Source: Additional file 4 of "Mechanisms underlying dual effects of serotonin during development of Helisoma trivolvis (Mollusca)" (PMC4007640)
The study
The snail develops from egg to juvenile inside transparent egg capsules, one embryo per capsule, many capsules per egg mass. The authors keep egg masses in drugs that act on different serotonin receptors and follow embryo length, body form and type of movement.

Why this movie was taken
It shows live embryos treated with 5-CT, an agonist of 5-HT1 receptors and partial agonist of 5-HT7 receptors. Treatment began at the early trochophore stage (stage 19) and the recording was made after 84 h. The main 5-CT experiments used 1 µM at 25°C; the caption gives no dose. Companion movies show untreated embryos and embryos given another agonist. This is a single grey-level transmitted-light view with no fluorescent marker; several capsules are partly or wholly in view. No clock, label or scale bar is visible in the frames supplied; frame interval and scale are not stated. Many frames are repeats (about 423 distinct of 1269).

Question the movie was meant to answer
After this treatment, what do the embryos look like, and how, if at all, do they and their parts move within the capsule?

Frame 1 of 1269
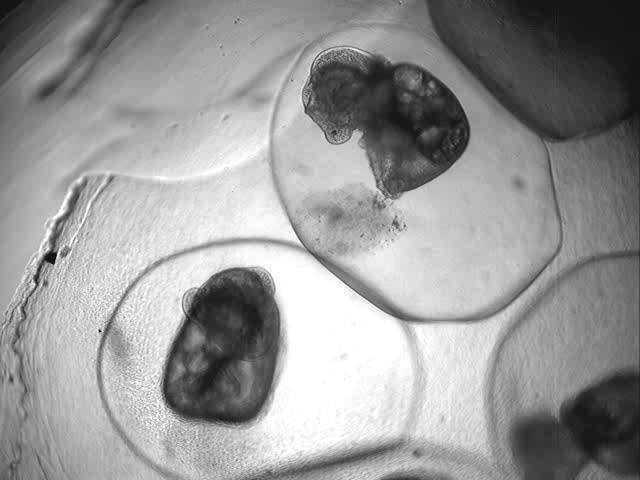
Each snail embryo develops alone in a fluid-filled capsule, taking up nutritive albumen as it grows from trochophore through veliger to a crawling juvenile. In normal *Helisoma*, cilia first rotate the embryo, stirring the capsule fluid and probably aiding oxygen supply. Serotonergic sensory-motor neurons (ENC1) speed this beating, notably when oxygen falls. Later the foot takes over with gliding and muscular movement, as head, mantle, shell and beating heart form. 5-CT should engage 5-HT1-type and, partially, 5-HT7-type receptors continuously, testing whether these pathways influence body formation as well as movement.

After 84 h of treatment, the embryos have differentiated well beyond trochophores. A deep notch divides the embryo in the upper capsule into a thin-rimmed head-foot and a rounded visceral mass containing large pale bodies, probably albumen-laden cells. A clear rounded bulge on the head-foot carries a small dark spot, probably a pigmented eye at the base of a tentacle bud, so head tissue appears to have been patterned under the drug. The neighbour looks more compact, with two clear bulges at one end that could be similar head lobes. A particulate cloud beside the upper embryo might be shed tissue or capsule material. Both embryos have room to move, but one frame cannot show whether cilia, muscle or heart are active.

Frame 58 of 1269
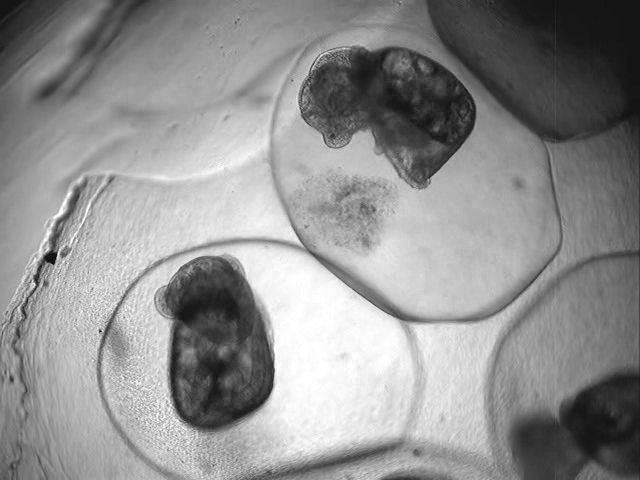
Both embryos in full view are moving inside their capsules, so motor machinery still works after 84 h in 5-CT. The upper embryo moves one body part against another: its visceral mass, quiet at first, swings away from the head-foot late in the interval by roughly 12 degrees, while the head bulge and its dark spot shift only slightly. Body-wall or retractor muscle acting at the neck would do this. A roll could exaggerate the wider notch, but the head keeps the same aspect, which makes rolling of the whole body a poorer explanation. The lower embryo tilts steadily and rolls about its long axis, bringing the dark cleft between its pale visceral cells into a more central view. Surface cilia or slow muscular turning could drive that; cilia themselves are not resolved.

The particulate cloud also rearranges: its dark clumps move away from the embryo's tip into the middle of the cloud. It is therefore loose material, probably stirred by ciliary currents. The lower embryo's clear bulges travel with its body, so they are attached tissue. The partly visible neighbour barely shifts, so activity may differ between embryos.

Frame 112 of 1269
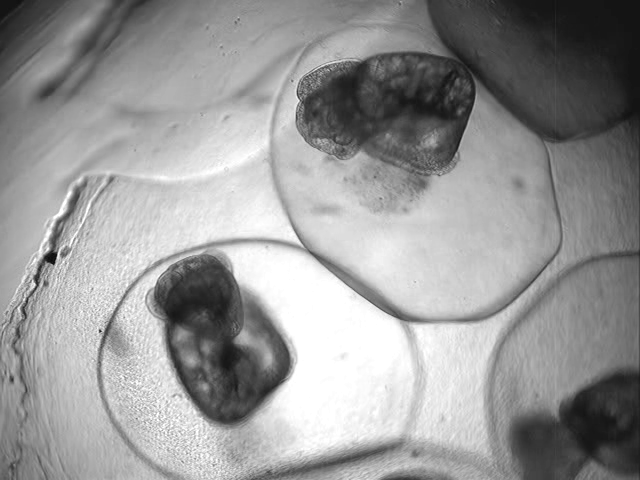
The upper embryo continues to turn its visceral mass about the neck, adding roughly another 13 degrees, and its head-foot then turns too, so its notch closes and the pointed end looks squared as the thick mantle margin comes face-on. The first part looks like bending at the neck; the later part needs roll as well.

The lower embryo first tilts, then mainly turns about its long axis. This brings a flap-like head-foot lobe into profile, set off from the visceral mass by a sharp notch. It therefore shares its neighbour's two-part body plan, and the compact form I described at first was partly viewing angle. Its head-foot now rests against the capsule wall, so a foot holding or creeping on the wall is as likely a support for this turning as free ciliary rotation. A pale crescent opening to view beside its albumen-filled cells is probably a fluid space under the mantle; no heartbeat can be made out.

The particulate cloud is carried along beneath the upper embryo and draws closer to it. Ciliary flow, perhaps acting on mucus-bound material, would explain this. The partly visible embryo still barely moves.

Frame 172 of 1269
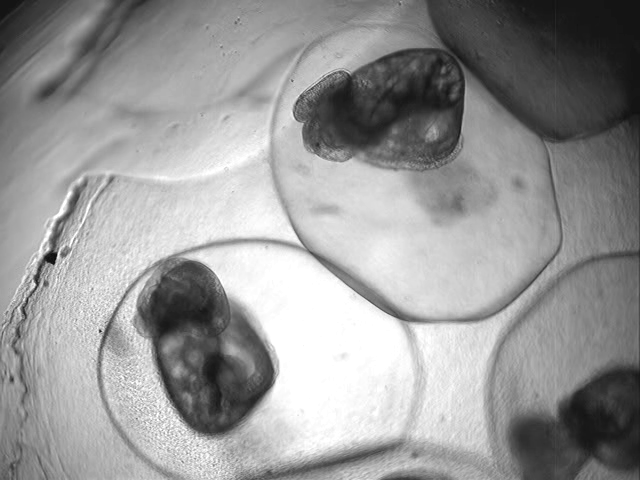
The lower embryo turns slowly while its head-foot keeps against the capsule wall, as an animal holding on by its foot would. The head-foot comes more face-on, so the side flap now reads as part of a broad, thin-rimmed lobe behind a constricted neck. Its visceral mass behaves differently: the pale crescent narrows and the nearby corner smooths out, then both partly return while the head-foot keeps its new aspect. Rolling of the whole body explains this poorly, so slow muscular flexing of the body or mantle is probably at work. One such cycle is too slow and too isolated to be a heartbeat.

In the upper embryo, the cleft between two head-foot lobes deepens, either as the view changes or as the lobes part. The particulate cloud drifts past the head-foot to beneath the rear of the visceral mass and blurs, consistent with ciliary flow carrying it out of focus. A faint streak that it passed stays fixed, so that is separate material, perhaps on the capsule wall.

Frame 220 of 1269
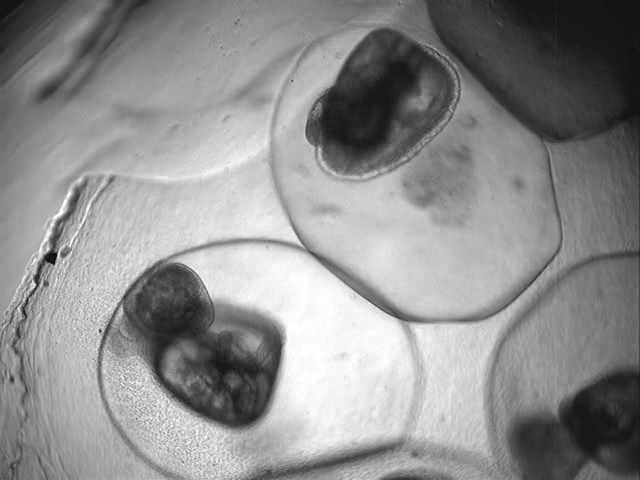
The lower embryo swings its visceral mass while its head-foot stays close to the capsule wall, its second lobe slipping behind the first. Because the two ends move by different amounts, a foot held on the wall with muscle turning the body at the neck fits better than cilia spinning a free embryo. The fluid space turns with the body and does not repeat its narrowing. A small ridged structure beside that space changes outline, possibly a mantle fold or the heart; turning could explain it, and no regular beat is evident.

The upper embryo both pivots and rolls, bringing its head-foot lobes mostly behind the visceral mass. A thickened, granular rim, only partly visible before, now appears as a continuous band along one side. It is probably the mantle edge, perhaps bordering a thin shell, which would mean mantle tissue has formed under 5-CT. A head-foot lost behind the body could still be attached to a wall facing away from the viewer.

The particulate cloud comes back into focus and spreads near the upper embryo, as gentle ciliary stirring would do. The partly visible neighbour barely moves.

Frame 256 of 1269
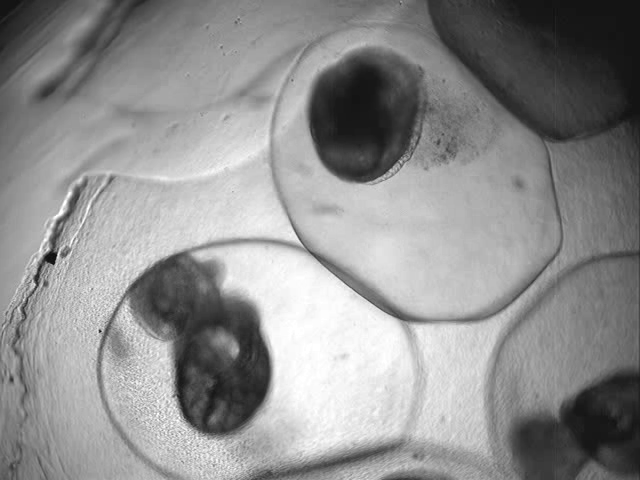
Both embryos turn faster late in the interval, the upper one ahead of its neighbour, so the two capsules hold separately driven movement. In normal *Helisoma*, spinning comes in surges driven by serotonergic ENC1 cells; intermittent cilia could still do this under 5-CT, but bursts of muscle at the neck would too.

The lower embryo turns about its long axis with its head-foot still against the capsule wall. A second head-foot lobe emerges on the opposite side, and the visceral mass narrows as it turns edge-on. The ridged structure keeps its parallel striations and is carried toward the body's edge, so it is probably a fixed mantle fold or muscle bundle, which weakens my earlier suggestion of a heart.

The upper embryo turns until its head-foot is hidden and its rim survives as a short beaded strip along one side, consistent with the edge of a mantle or shell seen obliquely. Beside it, the particulate cloud rises and separates into sharp granules, supporting loose debris stirred by ciliary flow. No regular heartbeat is evident.

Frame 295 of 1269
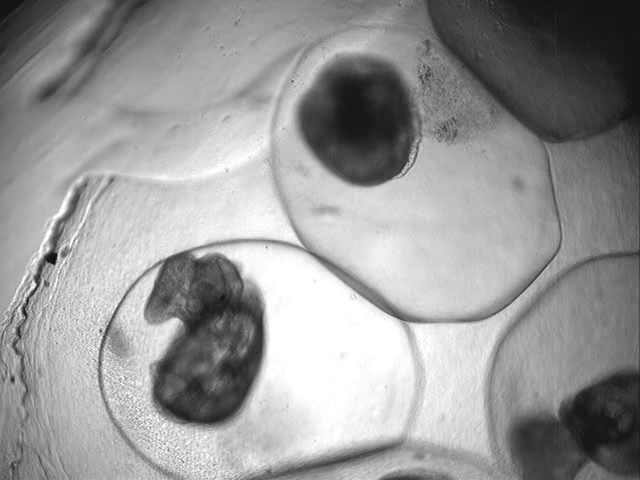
The lower embryo has turned far enough to show what is probably its head. As one head-foot lobe turns into profile, a small, dark spot appears near its clear margin, then moves inward with the tissue, as a pigmented eye would and as the spot in the upper embryo's head bulge did earlier. This lobe is therefore probably the head and the tapering, thin-rimmed lobe opposite the foot, so eye and regional identity seem to have developed in both embryos under 5-CT.

A thin, clear lip emerges where the visceral mass faces the foot, probably the edge of the mantle or young shell. The head-foot stays outside it, but one view cannot show whether it could withdraw. The pale space breaks into patches as deeper tissue turns past, without rhythmic change.

Turning is fastest early and then slows, with the head-foot still at the capsule wall. The upper embryo turns less and moves slightly from the granules, which spread along the capsule wall.

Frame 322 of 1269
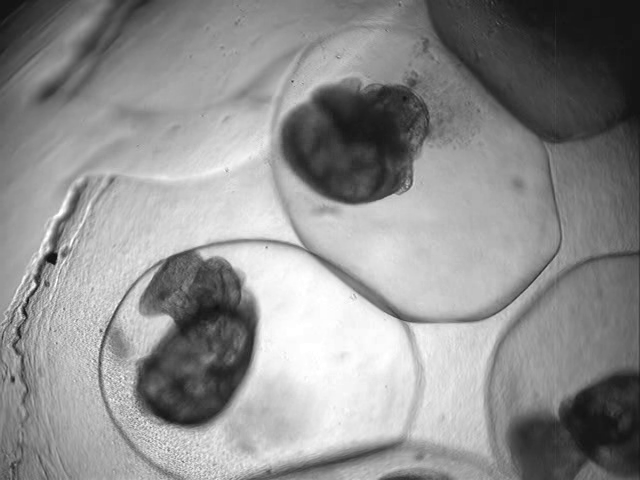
The upper embryo brings its head-foot back out from behind the visceral mass. A broad, thin-walled lobe swings into profile, carrying a small dark spot just inside its clear margin. The spot travels with the tissue and is probably one of this animal's eyes, like the spot seen in its head bulge before the head-foot was hidden and the one in its neighbour. Head identity has therefore probably formed in both embryos under 5-CT. The beaded rim stays on the visceral mass, separate from this lobe, as a mantle or shell edge would.

The lower embryo tilts its visceral mass toward the capsule wall while keeping its notch. The granules thin and blur as the emerging lobe nears them, probably dispersed by ciliary flow.

The upper embryo now moves clearly faster than the lower one and with different timing, so each animal's bursts come from its own motor activity.

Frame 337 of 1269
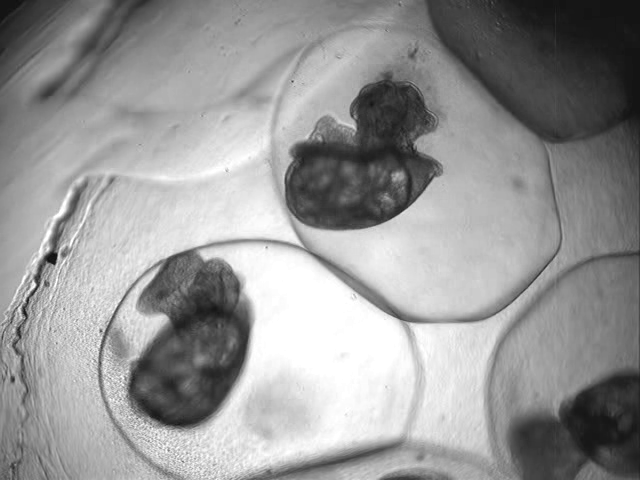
The upper embryo makes its fastest turn so far, its visceral mass sweeping round while the lower embryo only tilts slightly. The turn brings its body plan into side view. A neck joins the rounded head-foot to an elongated visceral mass, whose albumen-laden cells have come into focus. A dark, thick band along the neck side of that mass is probably the mantle collar. The visceral mass extends into a pointed lobe with a small curled tip, so the beaded rim I described was probably only the end of this mantle or shell edge. A thin translucent lobe emerges beyond the neck and could be foot or mantle tissue.

The notch opens as the visceral mass turns, so rotation accounts for much of it, though the neck may also be extending. Either a ciliary surge or a muscular swing of the body on the foot could drive so quick a turn. The head-foot stands fully outside the presumed collar, as in the lower embryo; whether either can withdraw is untested here.

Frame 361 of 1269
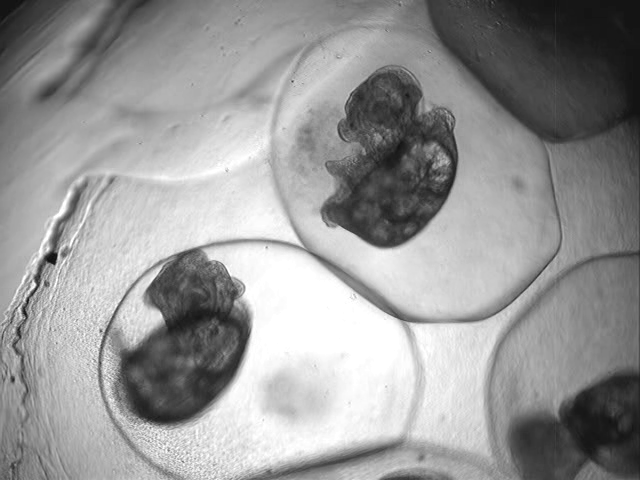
The upper embryo keeps turning fast. Its visceral mass swings by very roughly a third of a right angle, and a dark spot near the head margin moves round in the same direction, so here the head turns with the body rather than the neck alone bending. As the head comes face-on, two dark spots show on opposite sides of it, one in a clear rounded bulge. This is probably a pair of eyes beside tentacle buds, evidence for bilateral head patterning under 5-CT.

The roll shows the presumed mantle collar more obliquely. The pointed lobe broadens into a rounded, thin-rimmed flap, with a smaller knob at the collar's other end. I should therefore correct my last note: the curled tip is probably flared mantle edge, not an extension of the visceral mass. In the pale region beside it, branching dark strands come into view, perhaps muscle or tissue crossing a fluid space; they show no regular beat.

The particulate cloud drifts around the head-foot in the direction of rotation, as entrained fluid would carry it. The lower embryo also rolls, exposing a clear bulge on its head-foot, which stays at the capsule wall.

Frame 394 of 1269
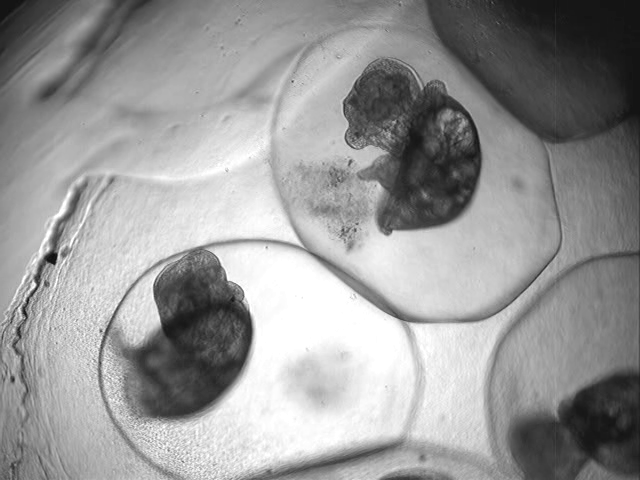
The upper embryo keeps rotating, with its visceral mass swinging away from the head-foot, fast at first and then more slowly. The head-foot turns less and its dark spot moves inward from the margin. Roll can explain this, but some bending at the neck is also possible. Fine lines now run along the neck, probably skin folds or retractor-muscle fibres; none visibly shortens. The branching strands turn with the visceral mass without beating, so they look more like fixed tissue than an active heart. The pointed lobe between neck and collar remains, and could be part of the foot or mantle.

Granules sweep from beside the head-foot past the collar and sharpen into focus, then lag as the body draws away. Their path follows the body's turn, as fluid driven by cilia would.

The lower embryo rolls mostly late, its visceral mass tilting out of focus and a dark spot, possibly an eye, appearing beside a clear bulge. This different timing strengthens the case for separately driven movement.

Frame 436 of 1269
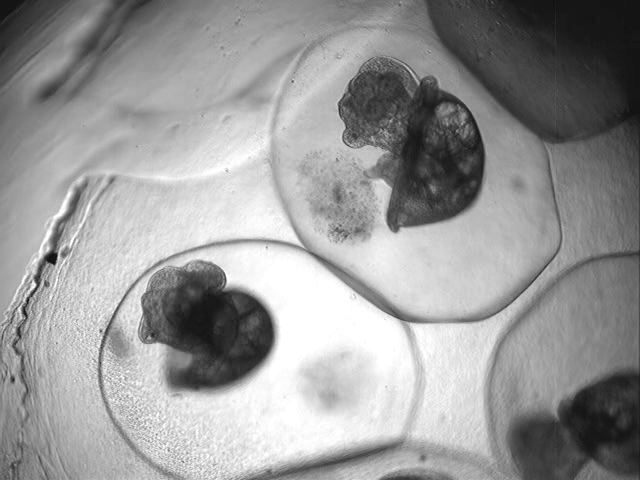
The lower embryo now does most of the turning, rolling and tipping steadily with its head-foot close to the capsule wall; cilia or a slowly creeping foot could carry it. As one clear bulge with its dark spot slips behind the visceral mass, a second bulge with its own spot emerges on the opposite side of the head-foot. Both bulges are briefly in view together, so this is probably a pair of eyes beside tentacle buds, which strengthens the case for bilateral head patterning under 5-CT in both animals.

The visceral mass looks shorter because it turns more end-on. A pale area crossed by branching dark strands comes into view, matching the upper embryo's. This repeated pattern suggests normal partitions between albumen-laden cells or mantle tissue; no beat is visible.

The upper embryo is at its quietest so far, rolling only slightly and bringing the presumed collar edge-on as a straight band beneath a dome-shaped visceral mass. Its head-foot still lies wholly outside, without visible retraction. The granules drift little, suggesting weaker local flow. The partly visible neighbour stays nearly still.

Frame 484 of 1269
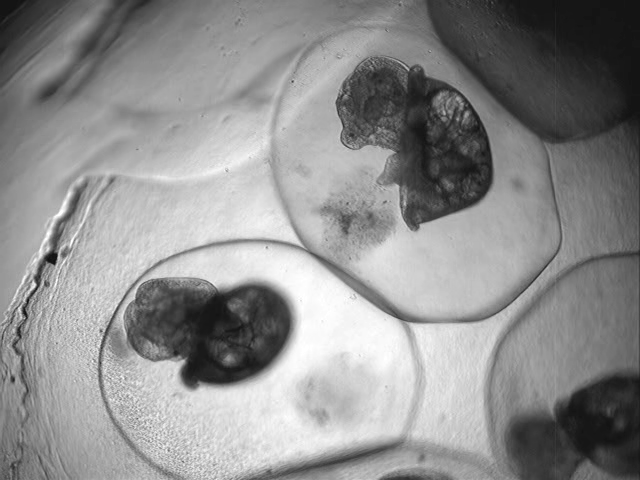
The lower embryo keeps turning smoothly and comes round to nearly the side view its neighbour showed earlier, its head-foot still by the capsule wall. Its head-foot lobes merge into one smooth, thin-rimmed outline, and the bulge carrying the dark spot slips out of profile. The visceral mass swings out from behind the neck, so the body looks longer. A dark knob sharpens beside the neck, probably flared mantle edge like the upper embryo's, so both animals seem to share this form under 5-CT. The branching strands turn with the visceral mass and frame pale patches, which favours partitions between albumen-laden cells; no beat is seen.

The upper embryo's visceral mass and collar tilt while its head-foot and dark spot stay almost in place, the visceral tissue moving about twice as fast as the head. That is what bending at the neck by muscle would produce, and oblique rolling of the whole body would not. Nearby granules shift toward the collar and partly gather into a branched clump, perhaps mucus-bound material moved by ciliary flow.

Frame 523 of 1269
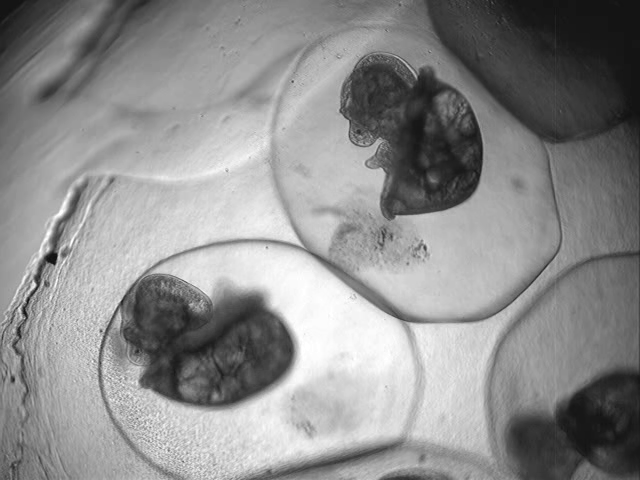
The upper embryo bends at the neck: its visceral mass swings about 15 degrees and draws its collar tip toward the head, while the bulge bearing the dark spot shifts little and keeps the same face toward us. Whole-body rolling would have carried the spot along, so muscle is probably contracting on one side of the neck. The gap between head and pointed lobe narrows as a result. Nearby granules move opposite to the passing collar tip, so local ciliary currents or return flow must add to simple dragging by the body's turn, which I had emphasised earlier.

The lower embryo turns slowly at first and then makes one of its fastest swings. Its visceral mass moves away from the head-foot, opening the notch and exposing a dark band along the neck side, probably the mantle collar. A translucent, out-of-focus lobe emerges beside that band. It resembles the pointed lobe between neck and collar in the upper embryo, so this is probably normal foot or mantle tissue rather than a defect in one animal. The branching strands now outline rounded pale units and turn with them, further favouring partitions between albumen-laden cells over heart or muscle.

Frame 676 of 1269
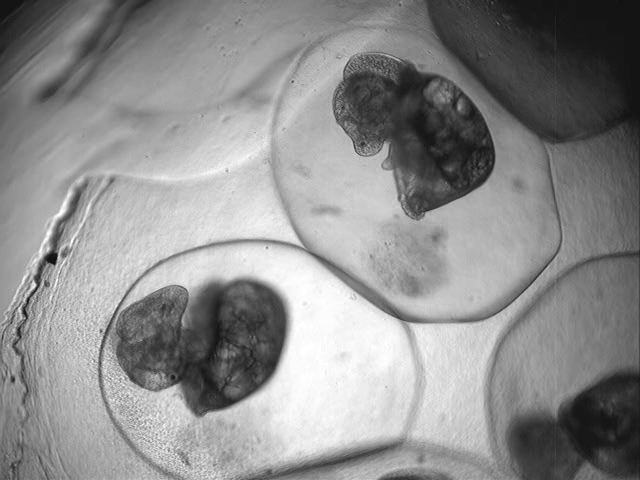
The upper embryo swings its visceral mass back and forth about the neck, the movement this interval shows most clearly. Relative to the head spot, the collar tip goes over by about 25 degrees, with one hesitation, then returns by about 17, while the head itself moves much less. Reversal against a nearly steady head is poor evidence for ciliary rolling and good evidence for alternating muscle. The pointed lobe disappears and returns with each swing. Its granules sweep past the collar tip, then blur.

The lower embryo's visceral mass swings upright, slowly and then faster, and the blurred lobe beside the collar slips behind it. The head-foot changes from a rounded dome to a flap with a pointed tip and concave edge, against the capsule wall, while a dark eye-like spot appears near the neck. This is probably the foot in profile, perhaps also reshaped by muscle. Beside the branching strands, one small patch dims and brightens about every 12 to 15 frames for a few cycles while tissue around it changes little. This could be a heartbeat, although a few cycles do not prove it.

A faint particulate cloud in this capsule drifts beneath the embryo, opposite to the body's turn, so local ciliary currents or return flow must contribute. The partly visible neighbour barely moves.

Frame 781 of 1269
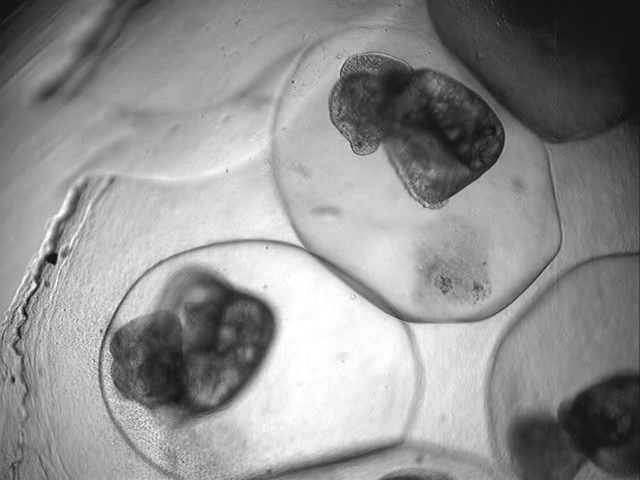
The upper embryo repeats its swings: the visceral mass moves away from the head, returns by about 12 degrees, then swings out by roughly 25 degrees, its pointed lobe slipping from view as the collar tip broadens into a rim-edged flap, matching a mantle edge seen face-on. The head-foot and dark spot shift far less. Repetition around a steady head makes muscular bending or twisting at the neck the likeliest cause. Nearby granules drift the same way as the collar tip and regroup, as entrained fluid would carry them.

The lower embryo turns slowly at first and then makes another very fast swing. The blurred lobe beside its collar rises into a thin-walled dome over a pale space, continuous with the visceral mass. It is therefore more likely mantle, perhaps under a thin young shell, than the foot tissue I had left open. A small angular structure appears inside and could be a mantle organ or fold, or part of the heart; it shows no clear beat while the body is moving. The head-foot keeps its place by the capsule wall, shifts toward a rounded, two-lobed outline and darkens as its eye-like spot is lost from view. Turning more end-on could explain this, and so could muscular rounding.

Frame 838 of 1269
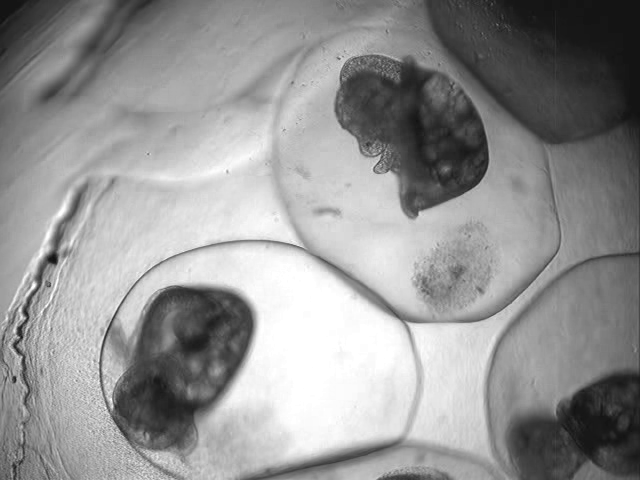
The lower embryo moves along its capsule: its head-foot slides round the wall while staying in contact with it, exposing a clear bulge at its far edge, and the visceral mass follows. This is how a foot gliding on the capsule would carry the animal, so crawling is a better description than rotation in place, although foot contact cannot be seen directly. Its blurred dome sharpens into a thin rim continuous with the visceral mass, enclosing a pale crescent. This supports mantle, perhaps with young shell, over a fluid space; the crescent opens with the turn, too slowly for a heartbeat.

The upper embryo swings its visceral mass back by about 20 degrees, turning the mantle collar from face-on to edge-on while its head-foot keeps nearly the same aspect. The broad flap narrows to a dark knob, and the pointed lobe reappears beside the head bulge as a separate projection. This further return stroke is best explained by muscle at the neck. The nearby clumps loosen into an even, oval cloud, as gentle stirring would do. The partly visible embryo stays almost still.

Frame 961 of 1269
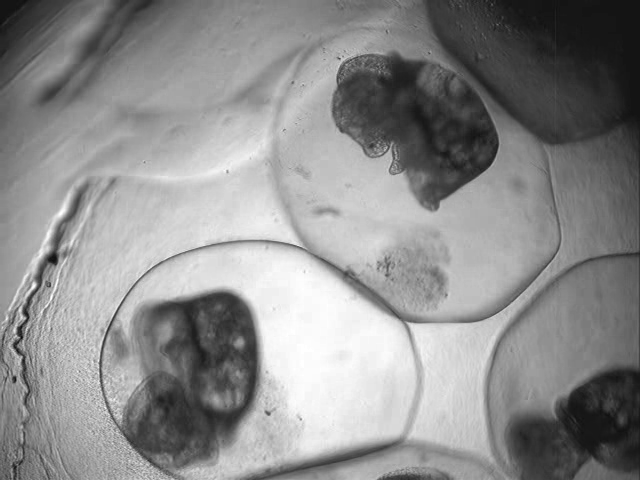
The lower embryo now rocks. Its visceral mass first turns until a dark groove separates the albumen-laden cells from a pale mantle region and replaces the crescent with an angular internal structure. It then rolls partly back, so the crescent returns, before the groove and angular structure reappear. The head-foot moves less, until late, when it shifts along the capsule wall. Molluscan cilia usually beat in one direction, so reversal points to slow muscular twisting at the neck while the foot holds the wall; passive wobble against the wall is a weaker alternative. The slow, irregular timing is not that of a heartbeat.

The upper embryo does much the same: after a small back-and-forth, its visceral mass swings about 20 degrees away from a nearly stationary head-foot, then returns partway, and its pointed lobe separates further from the head bulge. The two animals' swings are not in step, so each generates its own. Granules in both capsules drift and regroup, consistent with continued stirring by cilia.

